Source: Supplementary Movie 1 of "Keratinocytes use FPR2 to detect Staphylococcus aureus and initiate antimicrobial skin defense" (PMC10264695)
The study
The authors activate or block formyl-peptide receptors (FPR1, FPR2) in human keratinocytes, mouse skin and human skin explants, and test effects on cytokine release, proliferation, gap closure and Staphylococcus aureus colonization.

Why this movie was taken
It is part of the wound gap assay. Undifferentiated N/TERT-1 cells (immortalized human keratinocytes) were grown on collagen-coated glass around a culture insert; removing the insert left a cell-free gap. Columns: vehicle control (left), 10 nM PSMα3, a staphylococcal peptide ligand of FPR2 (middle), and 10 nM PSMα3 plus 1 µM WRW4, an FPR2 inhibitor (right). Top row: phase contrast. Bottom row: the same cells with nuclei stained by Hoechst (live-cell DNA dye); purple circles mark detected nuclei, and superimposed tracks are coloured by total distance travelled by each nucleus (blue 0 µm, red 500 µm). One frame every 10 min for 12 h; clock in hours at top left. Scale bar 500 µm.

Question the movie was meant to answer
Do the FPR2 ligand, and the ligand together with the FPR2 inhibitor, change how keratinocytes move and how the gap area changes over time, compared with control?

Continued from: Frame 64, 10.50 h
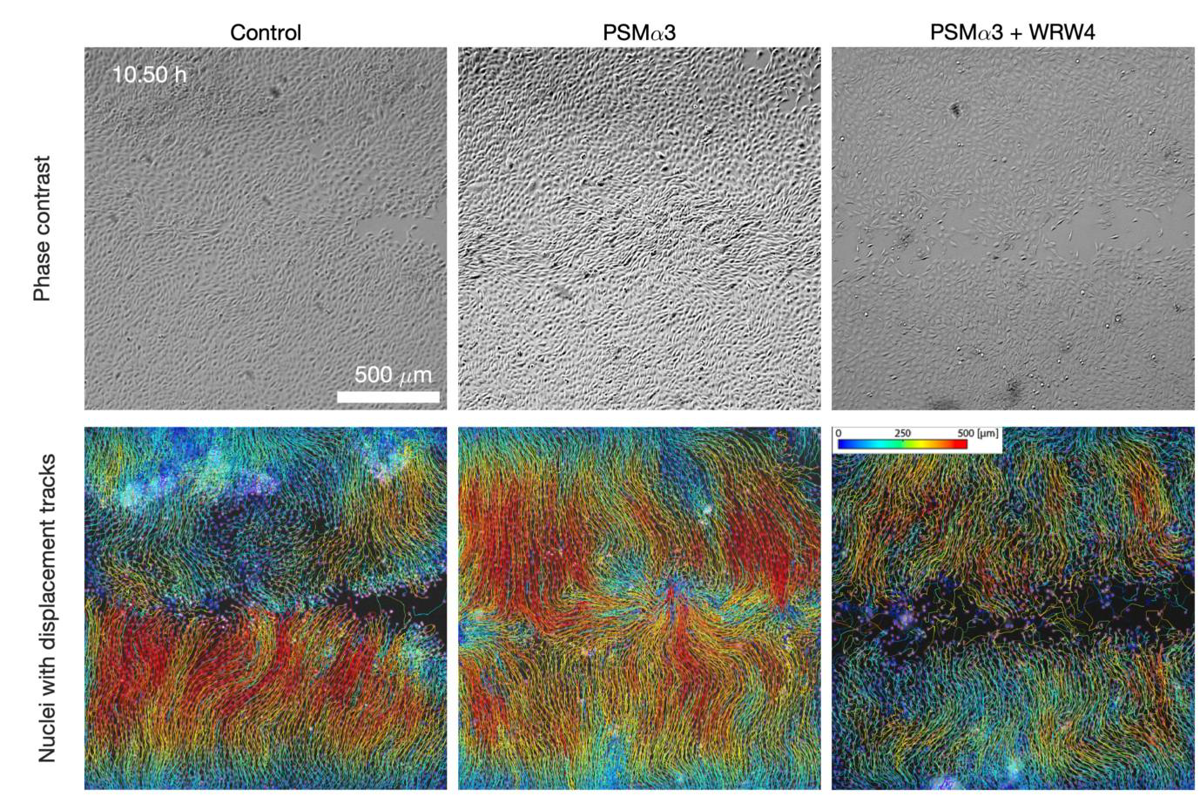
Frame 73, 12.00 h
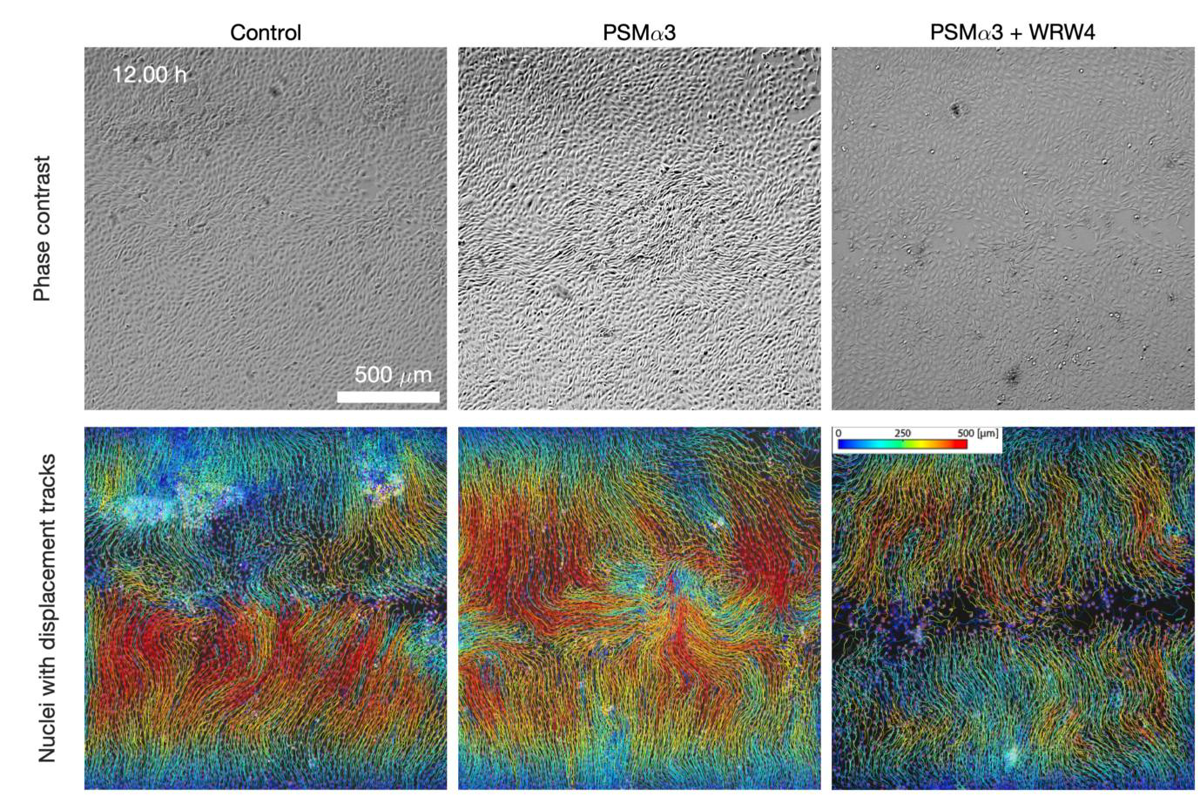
The control keratinocytes have now essentially closed their wound, about 3.5 h after PSMα3. Cells from both sides fill the lagging end until only a thin, loosely populated seam remains. The vortices in its slower sheet have dissolved, and the cells behind them stream toward the seam at about 35 µm/h, so this sheet was probably held up by poor alignment rather than by an inability to move.

With PSMα3, the closed layer keeps shearing, and its seam vortex has strengthened into a coherent swirl turning at about 40 µm/h, fed by streams that still arrive at 35–55 µm/h. The bare patch far behind one front persists, so closure has redistributed cells more than it has added them. Twelve hours is probably less than one cell cycle, which also favours migration over division.

With WRW4, elongated cells have nearly joined the margins, leaving several openings up to roughly 150 µm wide. Its sheets now move as fast as the control sheets.

Closure order fits FPR2-driven migration. Yet WRW4 falls below control, which suggests blocked basal FPR2 signalling, off-target effects or sparse seeding. PSMα3's narrower start also helped, so these single fields cannot isolate FPR2.

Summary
Undifferentiated keratinocytes close a cell-free gap mainly by collective migration. Edge cells lead onto collagen, and followers many rows back move almost as fast, probably through cadherin-transmitted pulling plus their own traction. Control and PSMα3 margins barely moved for about half an hour, while WRW4 margins started sooner. By 3 h, deep cells flowed toward the gap at about 30 µm/h in both PSMα3 sheets and one control sheet, but hardly in the other control sheet.

With PSMα3, scouts ran ahead from about 4.5 h, the sheets had met along most of the wound by 7.5 h, and the gap closed by about 8.5 h. Cells then kept flowing, turning along a crowded seam and into a growing vortex. Control advanced unevenly: vortices held up one sheet, a bulge bridged the gap by 9 h, and closure was essentially complete at 12 h. With PSMα3 + WRW4, total advance matched PSMα3 until 3 h, then from about 3.5 h closure fell to less than half its earlier rate while elongated cells wandered into the gap. The sheets sped up again after about 8 h, and small openings remained at 12 h. Bare patches behind some fronts suggest that spreading outpaced cell supply; division probably contributed little.

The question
Partly. PSMα3 keratinocytes closed their gap about 3.5 h before control. Yet one control sheet moved as fast as the PSMα3 sheets (34 against about 32 µm/h at 3–4.5 h); control lagged because its opposite sheet managed only 7 µm/h. With WRW4 the gap stayed open longest (9 and 12 h), and cells entered more individually, so closure was delayed rather than motility abolished. This order fits FPR2-driven migration. However, at 3 h WRW4 had not removed the gain, and it fell behind control only after about 6.5 h. The 0 h frame shows a gap about 10% narrower and denser sheets with PSMα3, and sparser sheets with WRW4. With one field each and no WRW4-only condition, the movie cannot assign the effect to FPR2.

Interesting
First, WRW4 sheets start fastest, then slow from about 3.5 h while individual cells scatter ahead of nearly stationary margins (4.5–6 h). FPR2 may support cell-cell coordination, or a sparse sheet may thin until it no longer transmits pull. Low density alone would favour speed in confluent epithelia (PMC5990758), so the reversal is informative. I am confident of the pattern, not the cause. Density-matched sheets, WRW4 alone and FPR2 knockout, with E-cadherin imaging, would test it.

Second, PSMα3 sheets do not slow on contact: seam cells keep about 40 µm/h, turn sideways, and build a coherent vortex by 12 h. Contact seems to redirect migration rather than stop it. Control also keeps moving at 34–38 µm/h across its largely sealed wound zone, so this need not depend on PSMα3. Washing out the ligand at closure, and following control equally long after its own closure, would separate these.

Third, one control sheet travels far while the opposite sheet circulates in a pair of counter-turning vortices (clearest at 6–9 h) and advances only once they fade. Local density or adhesion could set whether motion becomes advance or rotation. The vortices are real in the measured flow; why they form is unknown. Replicate fields with traction microscopy and measured density would show whether they recur.

